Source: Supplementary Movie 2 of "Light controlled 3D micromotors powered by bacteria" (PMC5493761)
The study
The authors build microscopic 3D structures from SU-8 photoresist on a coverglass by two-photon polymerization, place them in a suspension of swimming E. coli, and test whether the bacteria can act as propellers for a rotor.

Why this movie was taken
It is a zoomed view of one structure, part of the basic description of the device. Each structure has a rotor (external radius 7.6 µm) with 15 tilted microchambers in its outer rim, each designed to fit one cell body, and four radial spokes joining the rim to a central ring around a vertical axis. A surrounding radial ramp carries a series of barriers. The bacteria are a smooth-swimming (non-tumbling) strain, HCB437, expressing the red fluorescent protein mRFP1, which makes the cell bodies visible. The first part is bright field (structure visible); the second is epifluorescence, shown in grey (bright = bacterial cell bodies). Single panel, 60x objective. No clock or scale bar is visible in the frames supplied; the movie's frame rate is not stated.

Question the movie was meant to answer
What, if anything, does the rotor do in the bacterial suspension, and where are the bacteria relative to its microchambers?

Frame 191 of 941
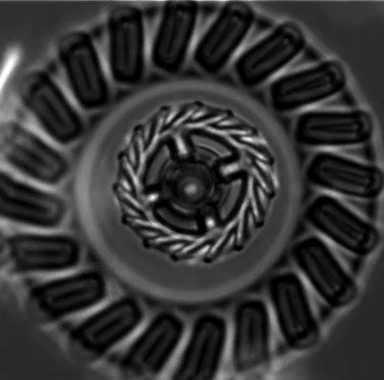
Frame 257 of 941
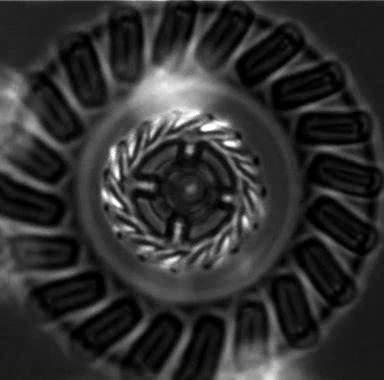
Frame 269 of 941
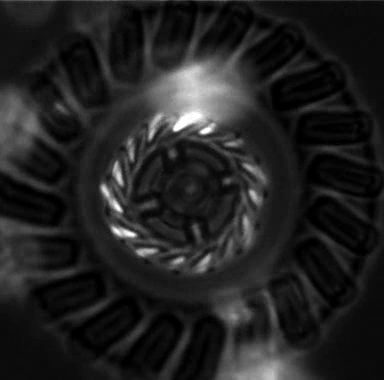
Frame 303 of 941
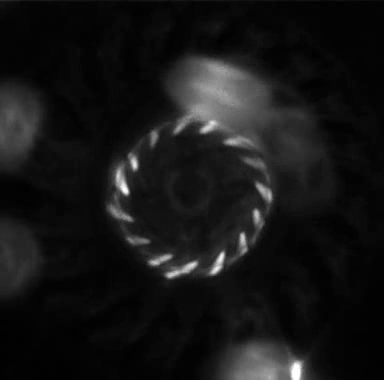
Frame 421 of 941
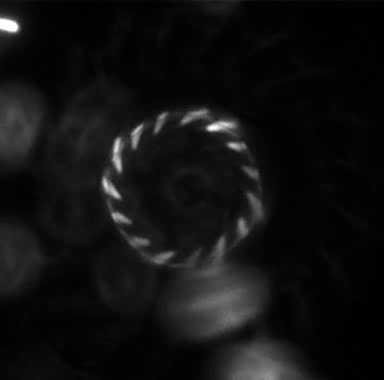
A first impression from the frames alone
The cells that stay longest beside the rotor circulate clockwise, opposite to the rotor, at two different rates. Seen: a bright, out-of-focus, tangentially aligned glow stays in the gap from about frame 191 to the end and always moves clockwise (1.3, then 0.9, then 1.1° per frame). A much fainter glow ahead of it also goes clockwise, right of the axis near frame 303, below it near 350, left near 403, above near 457 and right again near 511. That is roughly 1.8° per frame, so it pulls away from the bright glow. Counterclockwise visitors at similar radius stay only for part of a turn. Known: a rotor driven only by attached swimmers exerts little net torque on the fluid apart from bearing and wall friction, so the residents' flagella should push fluid backward while the rim drags fluid forward. Inference: my notes assumed that the fluid swirls with the rotor, but flow at flagellar radius, outside the rim, could be weak or even clockwise. The shared direction could come from that counterflow, from the chiral wall-following of E. coli near surfaces, or from chance with only two or so orbiters. Different rates and steady tangential alignment favour swimming over pure advection.

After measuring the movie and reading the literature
Free bacteria circle opposite to the bacteria-driven rotors
Around 31 of 32 bacteria-powered wheels examined, free bacteria run laps along the inner edge of the surrounding ring mainly in the opposite direction to the wheel, probably because E. coli tends to circle clockwise when it swims close to glass.

Limits first. The tests that would settle the cause cannot be run here: there are no beads, empty rotors or mirror-image rotors, and my attempt to place the orbiting cells at the glass by their blur failed. The direction is measured; the cause is inferred.

The rotor turns counterclockwise, pushed by trapped E. coli. Free cells lingering in the moat between rotor and ramp go the other way. Angle-time maps show unbroken clockwise streaks: a bright glow making almost two turns at about 1.2 then 1.0° per frame, and a group of fainter cells at about 2° per frame. Both rates also appear in bright field. The rim gives the opposite sign in the same analysis.

It is not chance. In bright field, clockwise motion dominates at 16 of 16 rotors in Movie 1 and 15 of 16 interior rotors in Movie 3. A single time window, which avoids counting a cell repeatedly, gives 49 to 0 and 46 to 3, the 3 all from one rotor with persistent counterclockwise orbiters. Four of the 32 rotors showed no orbiter in that window. Fluorescence in Movie 1 is weaker: 13-15 of 16 rotors near the ramp, 6 of 16 closer in.

The reader offered counterflow, chiral swimming or chance. Chirality is best supported. On open glass at least 25 µm from every rotor axis, curved tracks turn clockwise 25 to 0, and 43 to 2 slightly nearer; single-time counts are small but consistent, 5-11 to 0-1. Their circle radius, about 9.5 µm, is close to the 11 µm moat. Orbit speed, about 15-16 µm/s at an assumed 50 frames per second, is near free swimming. Structure tilt matches the top view, so this is clockwise from the fluid side, the known sense.

The authors suggest that flagella drive a counter-rotating flow. Two rates in one moat, counterclockwise orbiters that are not slowed, and no rise of orbit speed with rotor speed (Spearman -0.30 and -0.12, neither significant) argue against it as main cause. Rotor speeds vary little, so a weak flow remains possible.

The source paper's text, six figures and supplements, as read, do not report orbiters. The behaviour is published for non-tumbling E. coli in round wells, clockwise along the wall with rare exceptions. What is left is the setting: residents lapping against a live rotor. Whether they load it is untested. A robust but expected case of known surface chirality.

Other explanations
(1) Counter-rotating flow from the flagella carrying or helping the cells. For: the authors suggest such a flow and the direction fits; all rotors have the same handedness, so it cannot be separated cleanly. Against: two rates in one gap (1.2 and 2.1°/frame); the CCW orbiters at one rotor move at about 2.0°/frame, not slower than CW cells (1.5); no rise with rotor speed; same turning sense on open glass far from rotors. About 12% as main cause, more as a helper. (2) Rotor-dragged CCW swirl cannot cause CW orbits, but a weak one could explain why the few CCW orbiters of Movie 3 look faster (1.9 against 1.5, nearly all from one rotor). (3) Ramp barriers inject cells in one sense: the drawn guided path enters CCW, opposite; about 4%. (4) Chance: 31 of 32 rotors excludes it. (5) Artefact (aliasing, cells in turn): continuous streaks, rim control and time reversal exclude it. (6) The CCW exception is debris on the rotor: unlikely, 2.0 against rotor 1.58°/frame.

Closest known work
Nearest: PMC11753501 (opened by keyword): non-tumbling delta cheA E. coli in round wells 5-30 µm wide swim clockwise along the wall, rarely counterclockwise. Same: smooth swimmers, size, wall-following, clockwise, rare exceptions. Differs: no rotor or post. What is left as new: the same habit around a live rotor turning the other way, counted over 32 rotors. PMC13078776 (opened by keyword): E. coli clockwise seen from above a solid surface and keeping to one sidewall in straight lanes; no rotor. PMC13086583 (opened by keyword): clockwise-swimming E. coli turn symmetric printed discs; about discs, cites the source paper. PMC4438609 (abstract only): simulated wall slip sets circling sense. PMC5493761 (source): proposes counter-rotating flow, no orbiters.

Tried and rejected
Defocus size to place orbiters at the glass: stuck blobs 3.3-3.5 µm, bright glow 3.8 µm, faint orbiters 1.5 µm; the last probably caught rim cells inside the box, so neither support nor refutation. Fluorescence in Movie 1: noisy, contaminated. Fluorescence tracks on open glass: 38 tracks, 55% CW, uninformative. Movie 3 edge rotors dropped because the ring leaves the frame, seen after the first count. Faint-glow tracker beyond frame 547. Slow wandering objects as flow tracers: possibly stuck cells, not used.

